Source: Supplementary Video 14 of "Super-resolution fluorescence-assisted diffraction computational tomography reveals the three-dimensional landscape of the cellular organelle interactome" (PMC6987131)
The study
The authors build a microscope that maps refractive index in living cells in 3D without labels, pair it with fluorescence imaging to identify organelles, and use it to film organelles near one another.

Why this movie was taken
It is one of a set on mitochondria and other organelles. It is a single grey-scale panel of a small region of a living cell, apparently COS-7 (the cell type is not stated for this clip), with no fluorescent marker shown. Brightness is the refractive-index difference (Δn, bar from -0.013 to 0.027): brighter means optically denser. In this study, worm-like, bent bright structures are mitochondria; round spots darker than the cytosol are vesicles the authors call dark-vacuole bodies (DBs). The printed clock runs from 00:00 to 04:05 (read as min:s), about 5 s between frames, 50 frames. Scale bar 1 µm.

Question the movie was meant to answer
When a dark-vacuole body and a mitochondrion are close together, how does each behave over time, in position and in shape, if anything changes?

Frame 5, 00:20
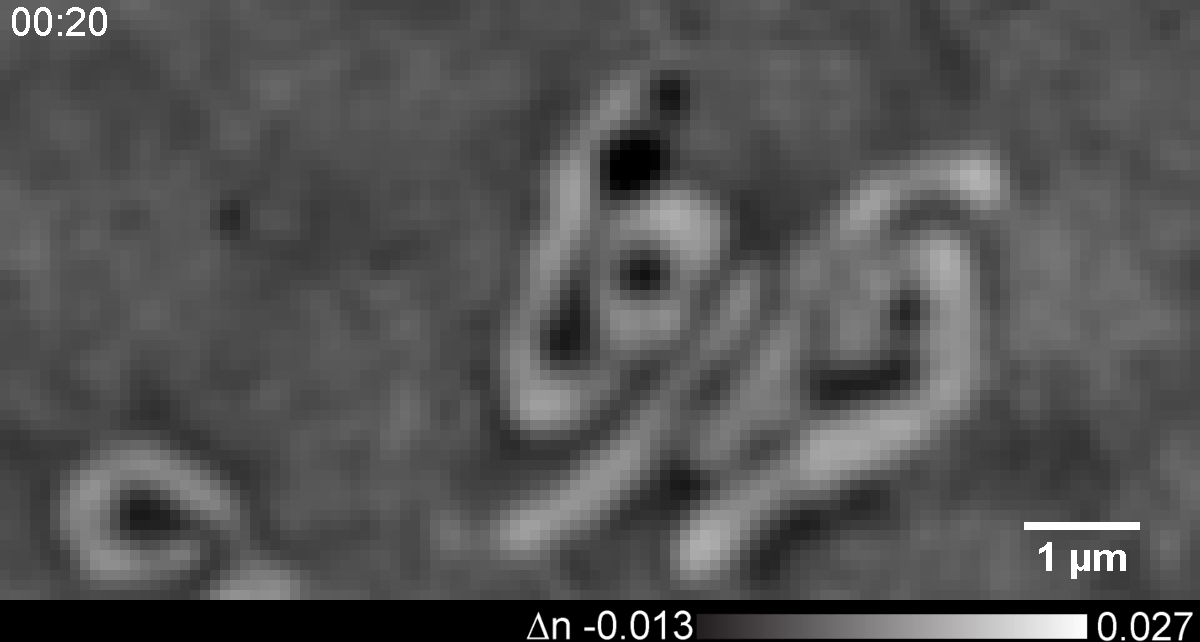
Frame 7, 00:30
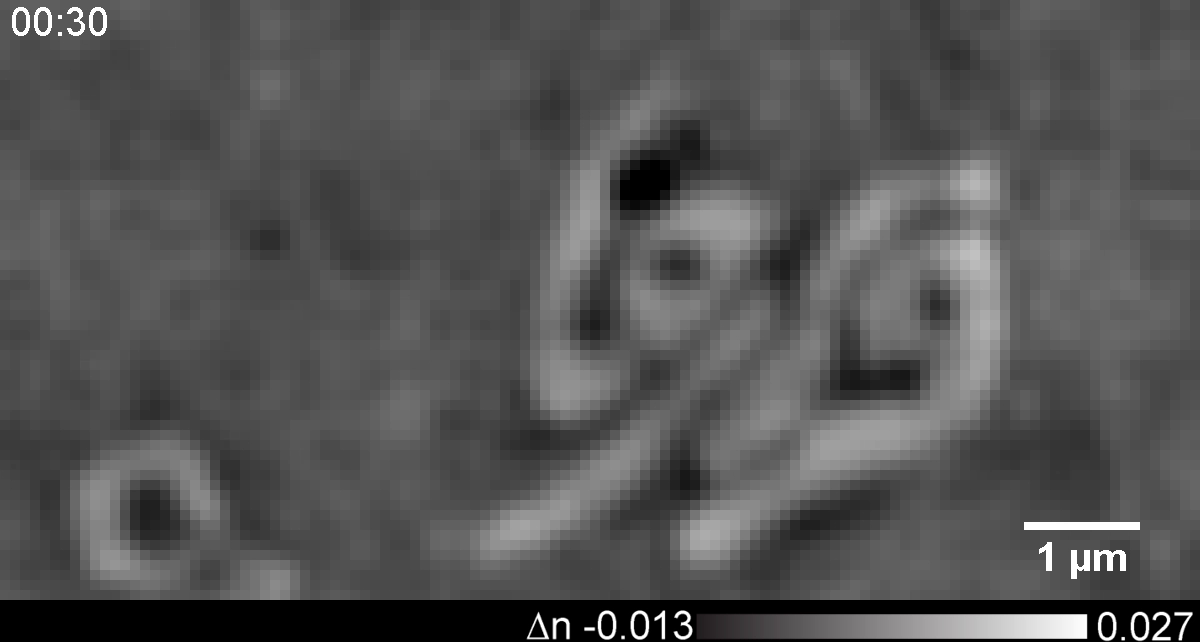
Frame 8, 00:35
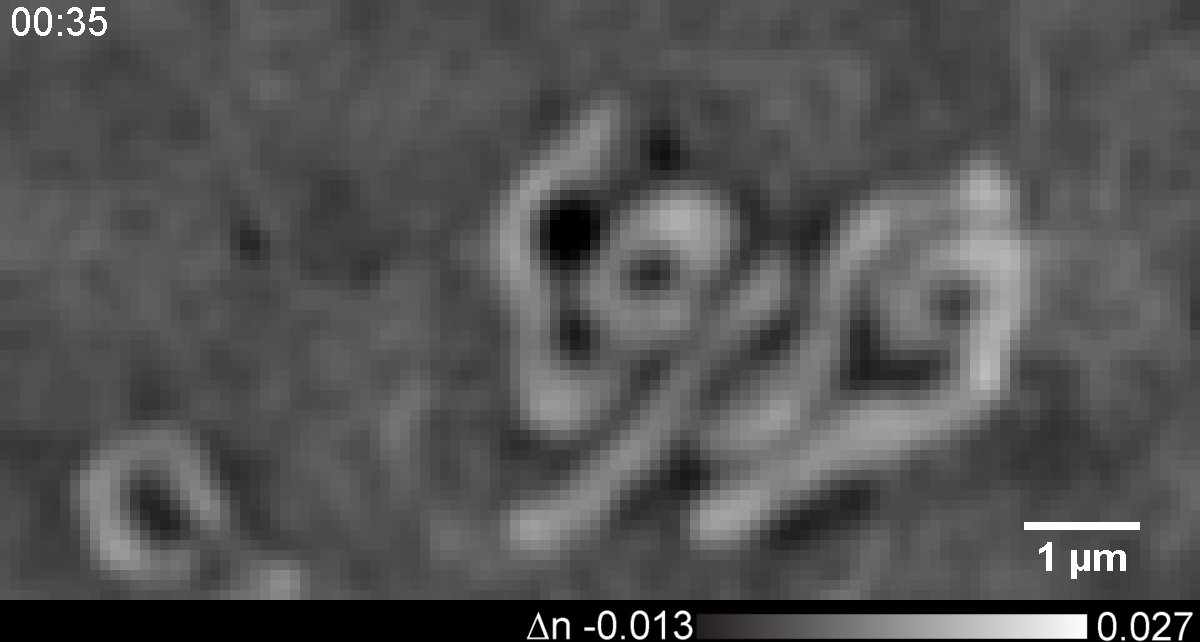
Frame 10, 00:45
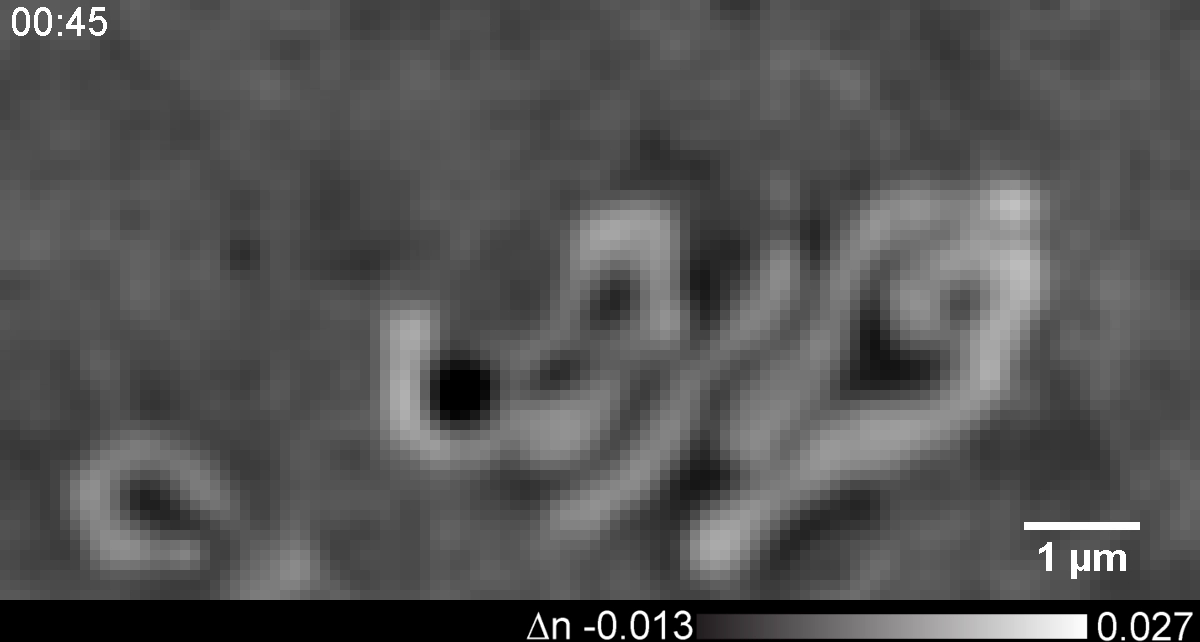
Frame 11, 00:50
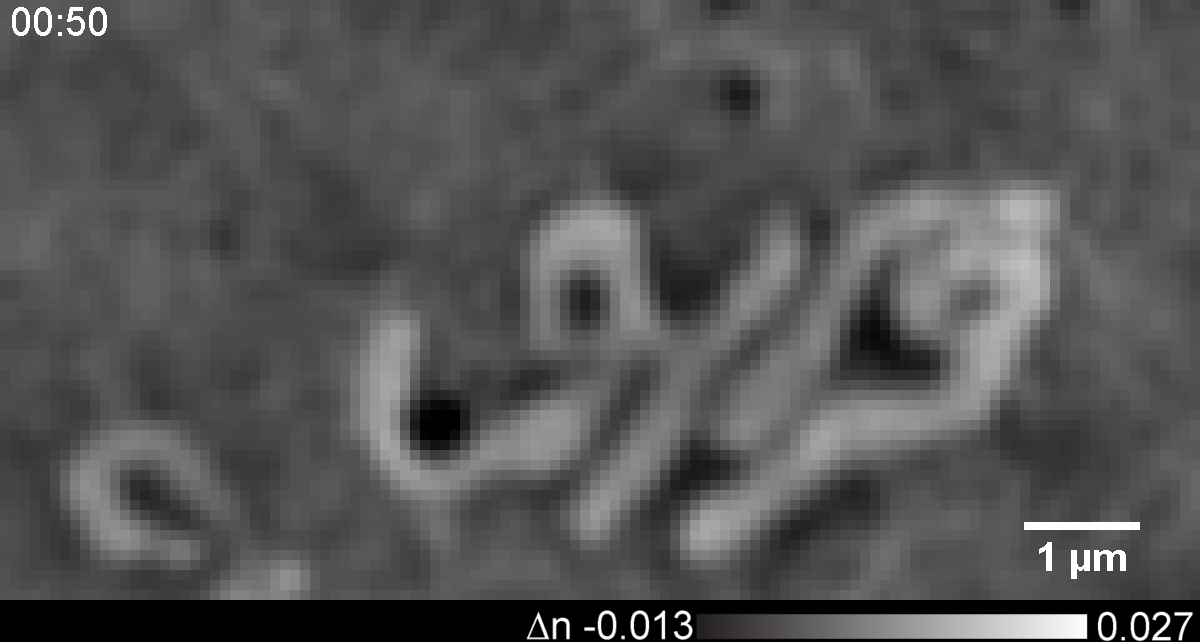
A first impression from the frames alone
The free mitochondrial tip curls over the DB, which suggests adhesive wrapping as well as pushing. Seen: the arm is nearly straight at 00:30, bends at 00:35 with its tip angled over the DB, and by 00:40 is a C around about half of the DB, closely following its outline. Inference: a DB that only pushed sideways on a flexible rod with a free end should make that end swing away or trail. A tip folding over the far side fits attraction along the contact, with tethers zipping up, or a tip pulled separately. The opening to an L at 00:45 would then be partial unwrapping under load. The notes mainly weigh pushing, pulling and a fixed tether; distributed adhesion would also let the DB slide along the arm while staying attached.

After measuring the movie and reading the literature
Vesicle pushes mitochondrial arm into a C
In one filmed event a moving vesicle pushes sideways into the loose arm of a mitochondrion, which drapes around its front as a C and opens as the vesicle slows; a model without stickiness makes the same C, so the C is no evidence for stickiness, though some stickiness cannot be ruled out.

In one event, a dark-vacuole body (DB) runs into a mitochondrial arm joined at its far end to a loop, and the arm takes a C shape around it. Why it does so is untested: there is no tether depletion, no microtubule label and no z-stack, and adhesion cannot be separated from arm stiffness in this clip.

The shape is real. The arm subtends 117 deg around the DB at 00:30, 138 at 00:35 and 207 at 00:40, stays at 182-204 until 00:55 and is about 150 at 01:00. There is no stage drift or repeated frame.

The first reader argued that a purely pushed free end would trail or swing away, so a tip over the far side suggests adhesion. The geometry fits trailing. The DB moves down and left; the C covers that leading face; the tip lies behind. The tip's direction is 42, 42 and 17 deg across 00:30-00:40, then swings outward to 124 deg as the DB slows from 226 to about 30 nm/s.

An overdamped elastic rod pushed by a disc on the measured track, with no attraction, wraps 194 deg at 00:40 against 206 observed, then forms the L and opens, with mean shape error 0.09 µm. Frame-9 wrap was 177-203 deg in 16 of 16 no-adhesion settings at 30 and 60 s. The C is therefore not evidence for adhesion.

Three results go against a pure-push reading. At 00:40 the real tip is 0.25-0.37 µm further in than the model, and attraction does not fix this. In frames 12-14 the real wrap exceeds the 30 s model by 21 deg, though only 7 deg at 45 s. And weak to moderate attraction with adjusted stiffness fits as well or slightly better (0.086 against 0.096 µm, below a native pixel). Only the strongest attraction clearly over-wraps. The frame-9 excess comes when the DB exceeds the paper's motion-artefact speed, so blur, tilt, wake flow or a brief tether are all possible.

Of 4 other movies viewed, 1 (Video 16) has a wide arc on the leading side of a pushing DB, on a mitochondrion held at both sides; 0 clearly show a free tip curling. In Video 21 a mitochondrion is hooked toward a departing DB, so attachment is plausible elsewhere.

Fig. 4e prints the 00:40 frame and the text says the collision changed mitochondrial shape. Collision of motile bodies with mitochondria is known (PMC5679753). What is added is the measurement that pushing is enough.

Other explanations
1. Pushing plus weak or moderate adhesion or a local tether: about 22%. Stiffer arm plus more attraction mimics softer arm plus none, so the shape cannot tell them apart. For: contact lasts to about frame 30 while the bright arc falls from about 240 to 115-150 deg; the paper reports DB-mitochondrion contacts of tau about 61 s; in Video 21 a mitochondrion is hooked toward a departing DB at frame 26 (1 event). Against: attraction does not remove the frame-9 tip error, and the DB leaves at 02:30 with no obvious pull on the arm (by eye).
2. Strong adhesion zipping the tip over: about 4%. Strongest attraction at 30 s over-wraps (229, 269, 242, 280 deg in frames 8-11, 270 at frame 13 against 151 observed; shape error 0.29 µm). With faster relaxation (10 s) error is 0.15 µm, but frames 10-11 over-wrap.
3. Separate pull on the tip by a motor or another organelle: about 6%. No second body is seen at the tip in frames 7-10, but microtubules are unlabelled.
4. Wake flow behind the DB, tilt, or acquisition blur: plausible additions for the extra inward bend at frame 9; the DB moves about 0.28 µm per 1.22 s acquisition at 226 nm/s, above the paper's 164 nm/s artefact boundary. Remaining about 3%: other.

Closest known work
Nearest is PMC6987131 (source, opened): the same event, described as a collision that changed mitochondrial shape. What is left here is only the wrap-angle measurement and the demonstration that pushing is enough for the C. PMC5679753 (opened, passages): motile bacteria collide with mitochondria in U2OS/COS-7 cells, push tubules aside and sometimes cause fission; same idea, different pusher, no free-tip analysis in the passages read. PMC5670236 (opened): lysosomes that adhere to, are trapped among, or carry mitochondria; shows attachment, not tip wrapping. PMC10008531 (opened, passages): mitochondria as bendable filaments shaped by the cytoskeleton; no vesicle contact in the passages read. PMC10810863 (opened, passages): data set on vesicles and mitochondria; no wrapping in the passages read. PMC9581844 (abstract only): elastic rod around a capstan, arc contact without adhesion.

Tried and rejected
My first draft said adhesion made the fit no better; the finer scan showed weak to moderate attraction fits as well or slightly better at adjusted stiffness, so the claim was narrowed. A first rod simulation was unstable at high stiffness and kept arm length fixed; replaced by an implicit version and checked with another contact radius, half the time step, early and late DB motion, fixed length and curved rest shape. Fixed length keeps the wrap but raises shape error above 0.3 µm in frames 9-10 and the frame-9 tip error to 0.6 µm or more. The skeleton had spurs, so ridge-following paths with hand-placed way points were used. Contour length and peak curvature were not relied on: the frame-5 trace has a false kink. The tracker in a check followed a different small vesicle in the main movie; those rows were discarded. The tip-threshold test in a check was uninformative, so tip position carries at least one native pixel (about 0.1 µm) of error. Video 15 as decoded does not look like the printed Fig. 4f and was not used as evidence.

